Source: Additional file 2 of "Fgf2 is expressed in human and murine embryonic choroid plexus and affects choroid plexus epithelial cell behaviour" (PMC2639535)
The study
The authors examine Fgf2 in embryonic choroid plexus, the tissue that secretes cerebrospinal fluid, and test how added Fgf2 affects choroid plexus epithelial cells in culture. Cells from the fourth-ventricle choroid plexus of E12.5 CD-1 mice are seeded in Matrigel, where they form hollow, fluid-filled spheres called vesicles.

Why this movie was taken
It is the treated counterpart of a control movie (Additional file 1: two days of filming, vesicles already grown for 8 days). Here the cultures are grown with 10 ng/ml Fgf2. Single panel, greyscale transmitted light on an inverted microscope; no fluorescent marker. The same field is followed throughout. The caption gives 1 h between pictures, but the small clock at lower left appears to run from about -47 h to 0 h over 78 frames, so the exact interval is unsure. Culture age at the start is not stated for this movie. No scale bar.

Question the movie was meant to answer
How do vesicles grown with Fgf2 behave over time, in size, shape and contact with neighbours, and does this differ from untreated vesicles?

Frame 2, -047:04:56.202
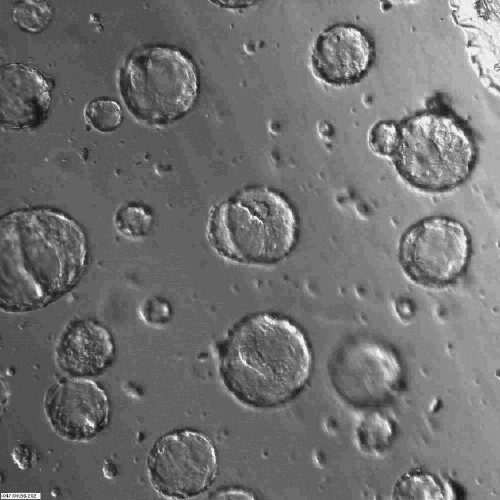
Choroid plexus epithelial cells have built closed spheres in the Matrigel, each a sheet of cells around a fluid-filled lumen. In the brain this epithelium makes cerebrospinal fluid: the apical Na+/K+-ATPase, the cotransporter NKCC1 and other transporters drive ions toward the ventricle, and water follows. In mice, choroid plexus NKCC1 knockdown cut secretion by about 40%, whereas loss of aquaporin-1 did not reduce it (PMC11809428). If these vesicles are polarised with the apical side inward, which transmitted light cannot show, the same transport would inflate them. Size would then reflect the balance of secretion, leak, wall stretch and cell number. Fgf2 could shift any of these, as a mitogen or by altering transport, so swelling alone will not separate growth from secretion.

The culture is already well established: most large vesicles have smooth, nearly circular outlines, as expected of a sealed wall under even internal pressure. Their sizes vary widely, and small spheres and cell-sized bodies lie between them, probably because founding clusters differed in cell number or started secreting at different times. Several large vesicles contain curved ridges, which could be folded wall or partitions left by earlier mergers. A small vesicle adjoins a larger one that also carries a dark clump, perhaps dying cells, and two similar-sized vesicles nearly touch elsewhere. One frame cannot distinguish fusion, budding or simple contact.

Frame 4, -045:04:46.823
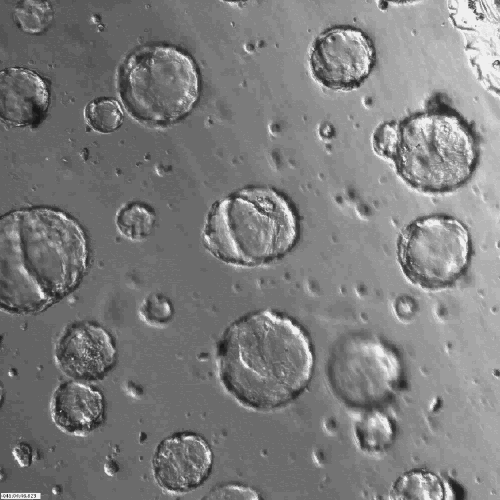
The vesicles appear to fill slowly and empty abruptly, each on its own schedule. Most large vesicles enlarge slightly over these two hours, as expected if the epithelium keeps moving fluid into a sealed lumen. Three do the opposite: the lower of the near-touching pair and the left-edge vesicle with a dark clump shrink within the first hour, while the vesicle nearest the bottom swells a little first, then shrinks in the second. The lower partner and the bottom vesicle each lose a little over 40% of their volume, if spherical. That is too fast for cell loss and fits fluid escaping through a brief break in the wall, though no breach is visible. In another epithelium, Hydra spheroids inflate by water entry, rupture once the tissue is stretched past a threshold, deflate and inflate again (PMC8664257); the shrunken vesicles staying round is compatible with a similar leak and reseal.

The pair now shows a clearer gap, so these vesicles have not fused. In the central vesicle, the side compartment widens beside a sharper ridge, favouring a partition between two lumens over a simple fold.

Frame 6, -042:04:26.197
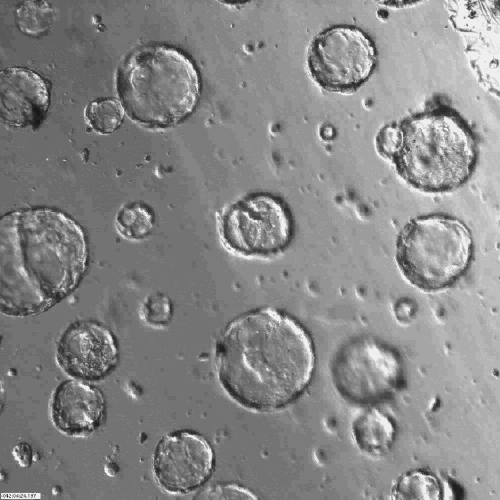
The central vesicle is the next to lose its fluid: within the first frame it drops to roughly half its volume, if near-spherical, and then stays small. As it deflates, its wall crumples into a deep cleft and the whole outline draws well inside its former position, with no wall or membrane visibly left behind there. That fits escape of fluid through a break; the gel probably closes in behind the retreating epithelium. The side compartment shrinks too, so the ridge probably does not seal off two independent lumens as I suggested; they may communicate, or both may have leaked.

The bottom vesicle and the lower member of the pair, which emptied earlier, are swelling again slightly, which supports resealing and renewed fluid entry. The pair is back in apparent contact with two separate outlines, so there is no fusion. The large vesicle below the central one keeps enlarging, while its out-of-focus neighbour shrinks by perhaps a fifth.

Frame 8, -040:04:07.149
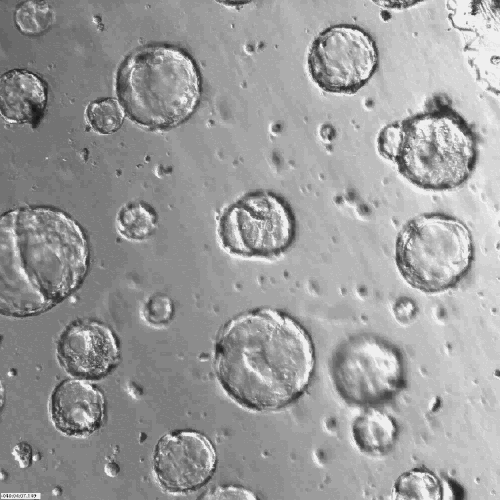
Slow refilling now dominates, with one new loss of fluid. The central vesicle begins to re-expand: its outline spreads outward again, and the side compartment widens with the main lumen. The epithelium has therefore probably resealed and resumed net secretion into its lumen, although the cleft persists, as expected while the wall is still slack. Both compartments have now shrunk and regrown together, which fits connected lumens but does not exclude separate ones.

The bottom vesicle and both members of the apparently touching pair swell slightly, and the pair's outlines stay separate. Gains this small over two hours fit fluid entry and wall stretch more easily than cell division, though Fgf2-driven proliferation could contribute.

The left-edge vesicle with the dark clump swells marginally, then shrinks in the second hour, losing perhaps a third of its volume if near-spherical. A leak is again likely, and the clump could mark a weak spot, but no rupture is visible. The out-of-focus vesicle no longer shrinks.

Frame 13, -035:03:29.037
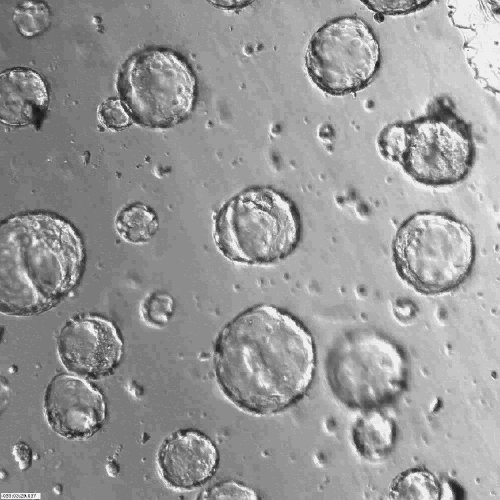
Individual vesicles now cycle through filling and emptying. The bottom vesicle, which emptied about twelve hours ago, swells for roughly five hours and then loses perhaps a quarter of its volume in the last two. This repeat supports leak, resealing and renewed secretion rather than a one-off injury.

The large left-edge vesicle shrinks abruptly about three hours in and its wall looks wrinkled afterwards. The large upper-left vesicle contracts early. Its small neighbour moves inward with the retreating wall, so the two probably adhere to each other or share matrix; they remain distinct, with no fusion. The vesicle with the dark clump on top loses about a third of its main body's volume, mostly early, while its side lobe keeps its outer edge and becomes more prominent. The lobe is much too small to have received all that fluid, so most probably left into the gel.

The central vesicle keeps refilling steadily and its cleft flattens as the wall tautens, mostly through the main lumen. The upper-right vesicle and the touching pair also enlarge. Most gains follow fluid entry plausibly; Fgf2-driven proliferation remains untested here.

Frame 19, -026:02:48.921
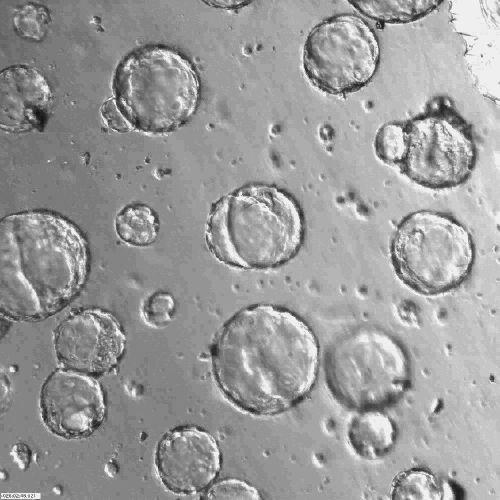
Filling dominates throughout this interval, and no large vesicle visibly empties. The central vesicle keeps widening until its wall is taut, and the bottom vesicle gains about 40% in volume, if spherical, more than it had just lost. The large left-edge vesicle loses its wrinkles as it reinflates. Such recovery requires a resealed epithelium, strengthening the leak-and-refill interpretation. The central side compartment widens together with the main lumen. In the clumped vesicle, lobe and body both grow, so transfer between them cannot explain the lobe's enlargement now.

Growth also crowds neighbours. The upper-left vesicle expands against its small companion, which now appears as a flattened cap; compression, overlap or fluid loss could each explain this. The touching pair has a closer boundary but still separate outlines, so I see no fusion.

Several small spheres change little, by about 15% in volume or less, so the gel is not swelling uniformly; one small cyst near the right-hand vesicle crumples, probably by deflation or death. Sustained growth leaves more time for Fgf2-driven proliferation to contribute, but fluid entry could suffice.

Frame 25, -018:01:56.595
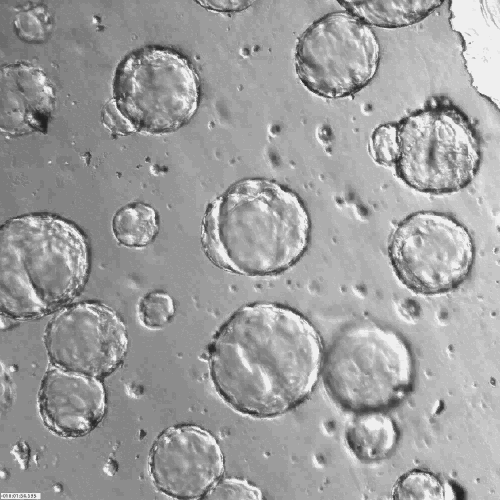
Net filling continues, and the growing vesicles are now pressing on one another. The upper member of the touching pair, the bottom vesicle and the upper-right vesicle widen gradually, each gaining very roughly a third to two-thirds in volume if spherical. The pair now meets along a broad, flattened boundary, but a wall remains between the lumens, so this is close apposition rather than demonstrated fusion. Fluid entry, with wall stretch, can explain the growth, and proliferation may be adding surface.

The central vesicle's main lumen expands while its side compartment narrows to a thin crescent. The ridge bulges toward the crescent as if under unequal pressure, so my suggestion that the two lumens communicate now looks less likely.

The clumped vesicle's side lobe crumples and withdraws from a pale rim midway through the interval, while the main body keeps enlarging. A local leak is probable, and transfer into the body is possible. The upper-left and right-hand vesicles show little net growth, so filling remains unsynchronised.

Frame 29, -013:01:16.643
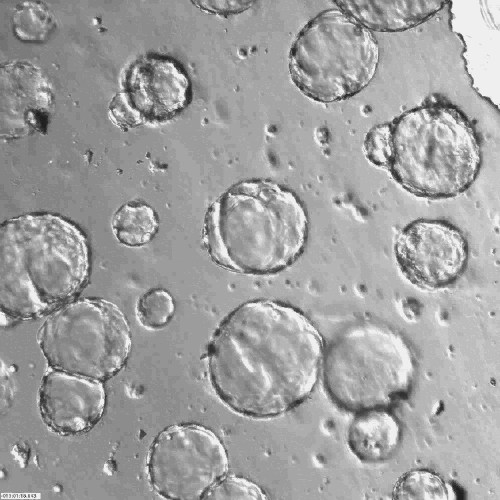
Two more vesicles lose fluid while most of the others keep filling, so emptying remains local to each epithelium. The upper-left vesicle holds nearly steady at first, then shrinks over the last two frames by roughly half its volume, if spherical, and its wall thickens and wrinkles. The right-hand vesicle loses nearly half in the last frame alone, a step of two hours. Both had nearly stopped growing beforehand, which probably means leak was already balancing secretion, or that the wall resisted further stretch. No breach is visible. The central vesicle changes little.

As the upper-left wall retreats, its small companion rounds up and follows it. This favours compression or overlap over fluid loss as the cause of the earlier flattened cap, and supports adhesion; the two remain distinct.

The upper-right, bottom and clumped vesicles widen, the last displacing its still-crumpled lobe outward. In the touching pair, the upper vesicle swells and flattens the top of its partner, yet a wall persists between the lumens: crowding without fusion.

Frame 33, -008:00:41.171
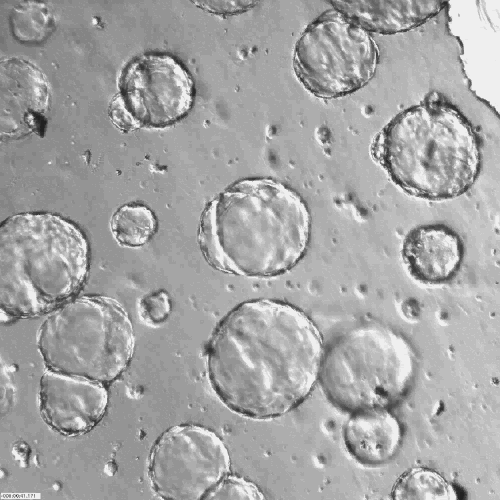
The right-hand vesicle turns from leak to refilling. It keeps losing fluid for about two hours, to less than half its starting volume if spherical, while its wall thickens as stretch is released; it then begins to widen again, but still holds only about half of what it had at the start of the interval or less. The upper-left vesicle also reinflates, once more flattening its companion. Both recoveries imply a resealed epithelium still moving fluid inward.

New losses continue elsewhere. The clumped vesicle's side lobe collapses to a thin cap after about two hours of stability; its fluid may have entered the main body, too large to reveal such a small gain, or the gel. In the last two hours the upper-right vesicle shrinks modestly, and a small sphere left of centre crumples to about half its volume, so deflation does not require large size.

The central side compartment widens slightly again, compatible with its own secretion. The touching pair's upper member grows a little, yet the wall between the lumens persists, so there is still no fusion.

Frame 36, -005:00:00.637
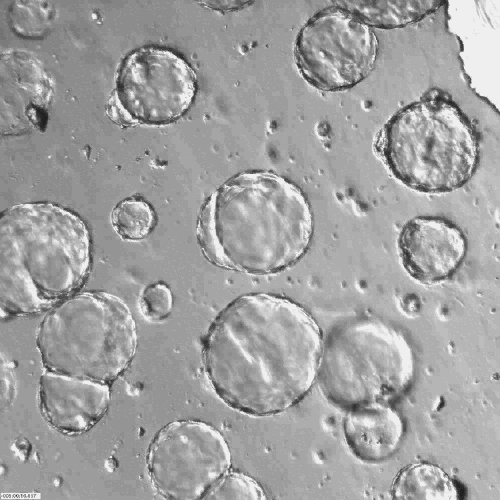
Refilling is the main activity again, and it works at very different vesicle sizes. The right-hand vesicle gains perhaps 40% in volume, if near-spherical, but its wall thins unevenly: one side stays thick while the opposite side looks thinner. Probably the epithelium is slack or more crowded there, so incoming fluid stretches the thinner region first. The small sphere that crumpled left of centre smooths into an oval with a clear lumen, so its collapse was reversible deflation rather than death.

The upper-left vesicle expands by about a fifth and squeezes its companion into an angular cap, as in its previous filling phase. The central, left-edge and large lower vesicles also widen slightly. The upper-right vesicle loses roughly a further fifth early on and then recovers part of it, a smaller leak-and-refill turn. The clumped vesicle shrinks a little, so net filling is not universal.

In the touching pair, a nearly straight wall still divides the lumens, probably because their pressures are similar. They share a broad contact but have not fused.

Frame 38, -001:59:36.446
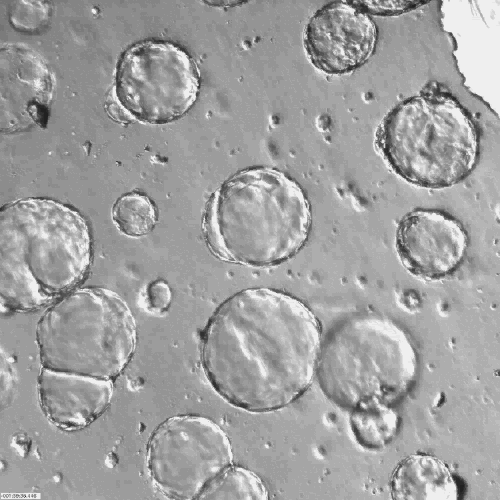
Several vesicles lose fluid in the same early step as the recording nears its end. The upper-right vesicle loses about 40% of its volume, if spherical, and then begins to regain a little. Its wall turns coarse as stretch is released, and its free side draws in toward the large neighbour, as if anchored there. The central vesicle also deflates, by perhaps a fifth; its side compartment narrows with it, so I cannot tell whether one or both leaked. The oval that had reinflated left of centre loses nearly half its volume, a repeat leak. Three losses together could be chance or a shared trigger; the whole gel also shifts slightly around this time, so mechanical disturbance is possible.

The small sphere beneath the out-of-focus vesicle holds its size, then loses about half its volume late and crumples. Its neighbour was already enlarging beforehand, so fluid transfer cannot explain all of that gain.

The upper-left and right-hand vesicles keep filling, the latter becoming rounder though one side stays thick, so whatever happened did not open every epithelium. The touching pair's dividing wall persists: still no fusion.

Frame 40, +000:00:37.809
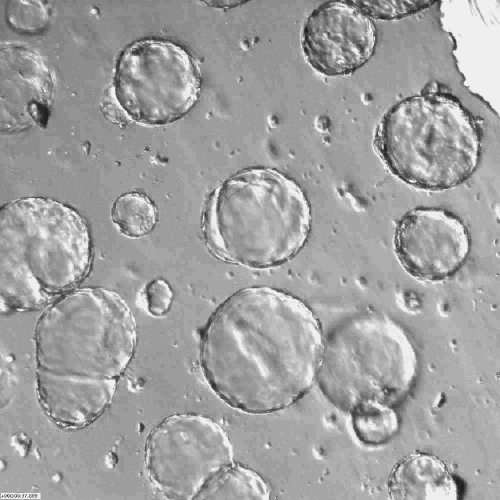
Slow filling closes the recording, with no clear new emptying. The right-hand vesicle gains roughly 15% in volume, if spherical, and the upper-right vesicle keeps recovering from its recent leak. The small oval left of centre also swells again. The small sphere beneath the out-of-focus vesicle regains a smooth, round outline with little change in size, probably as modest inflow takes up wall slack after resealing.

In the touching pair, the notch on one side smooths into a nearly continuous outline during the first hour; in the last hour the dividing wall turns from a sharp line into a fainter, doubled one. The partition may be tilting or leaving focus as the vesicles move against each other, or thinning before fusion. It still spans the contact, so fusion remains unproven.

Across the movie, these Fgf2-grown vesicles repeatedly lose and regain volume while staying largely separate. Whether Fgf2 alters this through proliferation or secretion requires the control and cell-level measurements.

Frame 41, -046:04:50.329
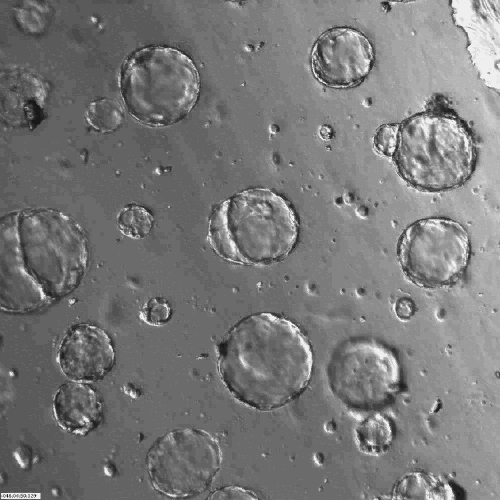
The clock has jumped back to about -46 h, and the same vesicles reappear at their early sizes: they have not suddenly shrunk or separated. The frame carries a clock time less than one second from an earlier frame, yet the small bodies in the gel are sharper and several walls look different. This is therefore a second focal plane of the same recording. It adds depth, not new time, and each event can be checked at two levels. The jump also allows a direct comparison of early and late states.

Most epithelia end with more fluid than they started with, despite repeated leaks. If near-spherical, the large lower vesicle and its out-of-focus neighbour more than double in volume. The upper member of the touching pair gains four- to fivefold, which means two and a half to three times the wall area. The epithelium could supply that by flattening, unfolding slack wall or adding cells; proliferation is plausible but not shown. The right-hand vesicle, having cycled, ends near its early size.

Contact also increases: two separate round spheres become a broadly joined pair, and the upper-left companion is flattened against its neighbour. In the left-edge vesicle, the early continuous ridge is only partly visible late, so the partition may have opened or left focus.

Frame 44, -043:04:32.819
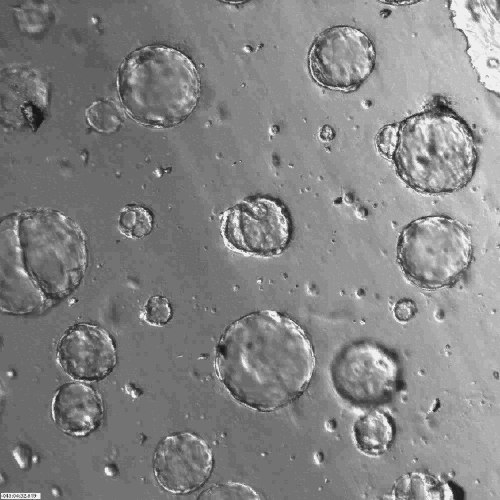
This second focal plane shows the opening hours again, so these are the same leaks seen at another depth, not repeat cycles. That the outlines shrink at both depths means whole vesicles lose volume rather than drift out of focus. The order of emptying argues for local failure of each epithelium. The bottom vesicle loses roughly 40 to 50% of its volume in the first hour, if near-spherical. The central vesicle collapses to about half in the second, and the out-of-focus vesicle gives up perhaps a quarter in the third, after enlarging until then. Meanwhile the large lower, right-hand and upper-left vesicles keep swelling slightly, so an osmotic change across the whole medium is unlikely.

The central wall buckles near a faint arc and bright patch already present in its main lumen. The cleft may therefore follow an existing fold or uneven wall rather than a new tear. Slight widening afterwards fits resealing and renewed fluid transport.

The small sphere left of centre shows two rounded profiles, fainter at the other depth, so it probably holds separate small lumens. The lower-left pair keeps two outlines.

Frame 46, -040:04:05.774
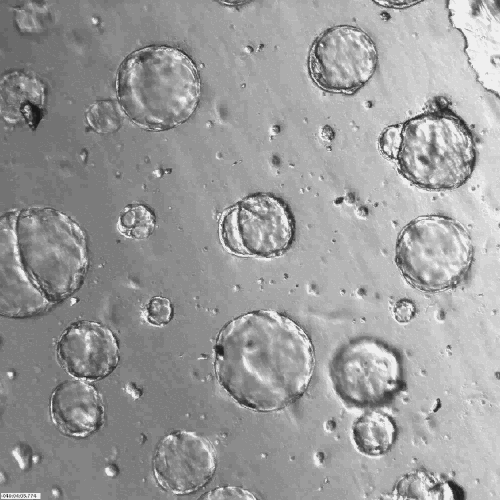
The vesicles enter a refilling phase, and this second depth changes two readings. The central vesicle regains perhaps 15 to 25% of its volume, if near-spherical. Its V-shaped cleft opens out until the inner ridge runs as a smooth line and the side compartment forms a clean crescent. Inflowing fluid appears to smooth the slack wall first, so much of this recovery needs little stretch or new cells.

The vesicle with the dark clump on top loses perhaps 15% of its volume, mostly in the first half, and its side lobe moves inward with the wall. Its contraction therefore begins in these hours, before the larger loss described at the other depth, probably through a partial leak.

As the upper-left-edge vesicle shrinks late, its dark clump stays put while the wall retreats around it. The clump is probably held in the gel or lies in another plane, which weakens my suggestion that it marks a weak spot.

The touching pair and bottom vesicle swell slightly; the pair keeps separate walls.

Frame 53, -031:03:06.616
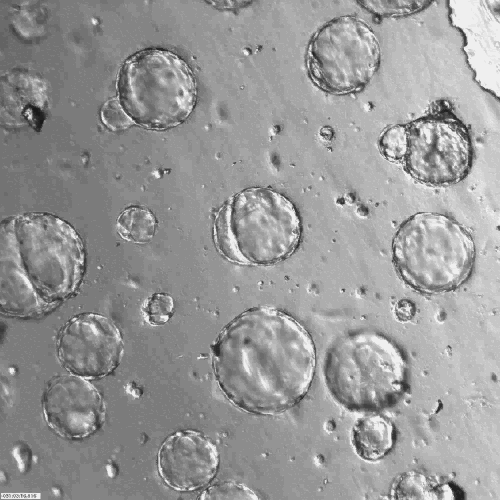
Refilling over these nine hours spans several local leaks, each matching a loss already seen at the other depth. The central vesicle gains steadily, by perhaps 60 to 70% in volume if near-spherical, and its wall becomes taut. The out-of-focus vesicle gains nearly half, as does the lower member of the touching pair, whose walls remain separate. Gradual gain in some vesicles beside stepwise loss in others fits continuous fluid entry punctuated by brief breaks, though secretion is not measured here.

The bottom vesicle fills, then drops; the upper-left vesicle shrinks early and partly recovers. The left-edge vesicle deflates into wrinkles. The clumped vesicle's body loses roughly a third in its early steps and creases, while its side lobe keeps its outer edge and extends inward behind the retreating wall. The whole lobe holds less than the body lost, so transfer into it can explain little of that loss.

The small sphere with two inner profiles becomes larger and shows a clearer dividing line, so its lumens are probably still separate.

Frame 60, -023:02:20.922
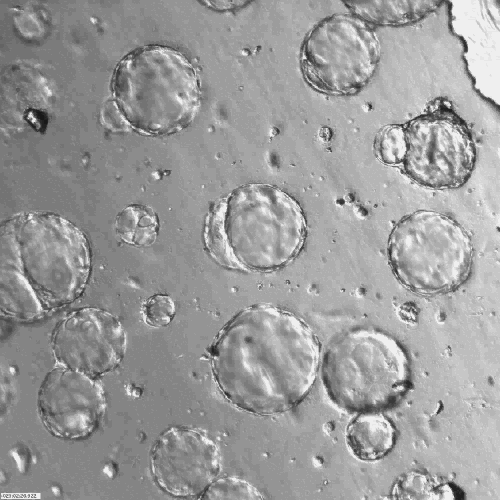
Nearly every epithelium is in net filling, and no large vesicle visibly empties, so eight hours pass with walls holding well enough for inflow to outpace leak. The bottom vesicle gains roughly half in volume and the upper member of the touching pair about a third, if spherical. The right-hand vesicle barely grows, perhaps because leak or wall resistance already balances inflow; in the zebrafish otic vesicle, lumen pressure itself slows fluid entry (PMC6773445).

Small spheres fill too. The one under the out-of-focus vesicle gains perhaps a third to a half, and the one between the left-edge and central vesicles about a third, while debris in the gel stays nearly fixed, which argues against gel swelling. The latter sphere now shows branching ridges, probably septa between several lumens.

Growth alone brings neighbours together: the pair's contact broadens with a wall retained, and the large lower vesicle nearly meets its out-of-focus neighbour. The small cyst near the right-hand vesicle turns ragged midway and stays so, which favours death over a transient leak.

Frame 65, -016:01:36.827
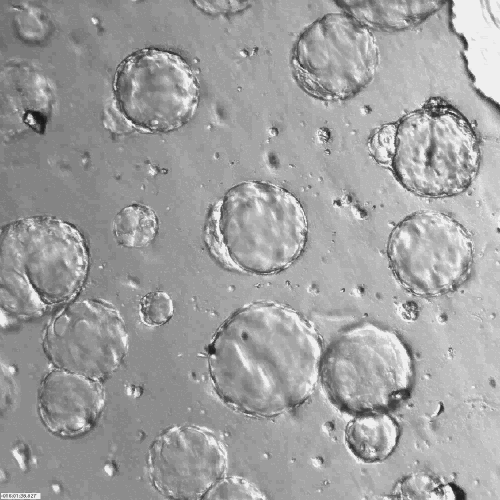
Growth and loss now run side by side, and the clumped vesicle shows how independent they are. Its main body gains very roughly 60% in volume, if spherical, while the side lobe crumples early in the interval. The body was already growing, and the lobe held only about a tenth of its volume, so the transfer I considered possible can explain little of this gain. A dark crease persists in the stretched body, suggesting a ridge or fold rather than simple slack.

The upper-left vesicle contracts by perhaps 15% and its wall thickens. This slow loss, just before the collapse described at the other depth, suggests leak had begun to exceed inflow before any abrupt escape.

The pair's upper member gains about half and presses on the left-edge vesicle, whose inner ridge fades above but persists below. That fading is visible at both depths, which favours a partition that has partly opened over a simple focus change. The septa in the small sphere left of centre fade too, so its lumens may be joining. Neighbours' walls remain, so there is no clear fusion between vesicles.

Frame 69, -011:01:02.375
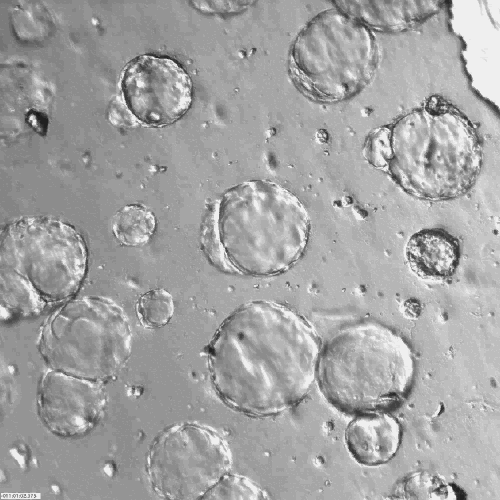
The right-hand and upper-left epithelia empty and recover at different times, so each seems to fail and reseal locally. The upper-left vesicle falls to roughly 40% of its starting volume in about two hours, if spherical, then pauses and regains some of that loss by the end. As its thickened wall expands again, renewed inflow probably exceeds leak. Its small companion has rounded up beside it without fusing.

The right-hand vesicle holds its size for about two hours, then keeps shrinking until only about a quarter of its volume remains. Unlike the upper-left one, it showed no slow loss beforehand, so gradual leak is not a necessary prelude. Its continuing loss also corrects my emphasis on brief breaks: this leak either stayed open or reopened. The dark, thick wall suggests that cells bunched and grew taller as stretch was released.

The bottom vesicle and the touching pair's upper member enlarge slightly; the pair's dividing wall persists.

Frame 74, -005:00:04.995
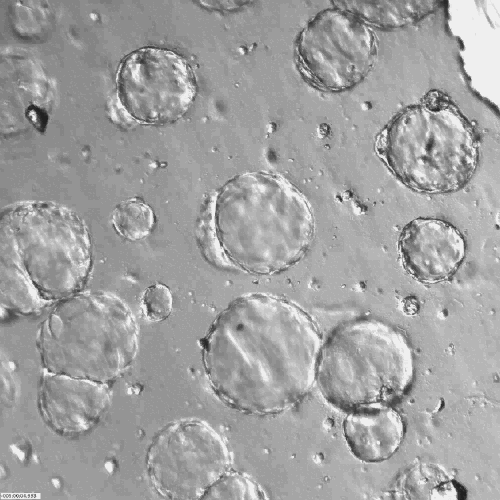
The right-hand epithelium turns from leak to net filling and nearly doubles its remaining volume over about six hours, if near-spherical. Its dark wall thins as the lumen clears, so unfolding and flattening of bunched cells can supply the extra area without division. This refill is several times slower than the preceding loss, as expected when a leak empties the lumen and transport restores it. One side stays thicker, so stretch is uneven.

The small sphere left of centre collapses within about an hour, then smooths and partly refills in the next two, implying rapid resealing. The upper-right vesicle loses roughly a third, mostly from mid-interval.

The clumped vesicle's lobe empties mainly in the first hour while its body hardly changes; fluid may have passed into either body or gel. The central and upper-left vesicles keep filling, the latter flattening its companion again. The touching pair's upper member enlarges, but the dividing wall persists, so there is no fusion.

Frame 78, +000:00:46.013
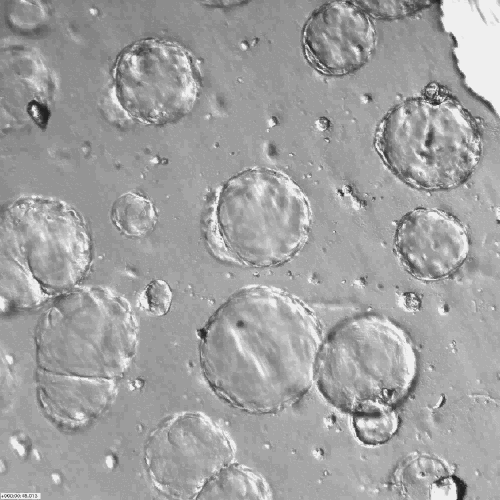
Leak and refill continue to the end of the recording at this depth. The upper-right and central epithelia hold their volumes, then drop in the same one-hour step, the first by about 40% and the second by perhaps a fifth, if spherical. The small oval left of centre loses nearly half in that step. The right-hand and upper-left vesicles keep swelling throughout, so a change acting equally on all of them is unlikely. But three losses within one hour, soon after the whole gel shifts slightly, could share a mechanical trigger that opened the weaker walls. The small sphere beneath the out-of-focus vesicle later loses over half its volume in one step, while its neighbour's growth stays gradual, which gives no sign of transfer.

The touching pair's shared wall straightens and lengthens by roughly 10 to 15%, and the notch smooths. At the other depth this wall fades and doubles in the last hour. Here, only seconds apart on the clock, it is still a single, continuous line. The fading there is therefore better explained by tilt or focus than by a dissolving partition. Broader adhesion under near-equal pressures could explain the straightening. These vesicles have joined surfaces, but their lumens have not fused.

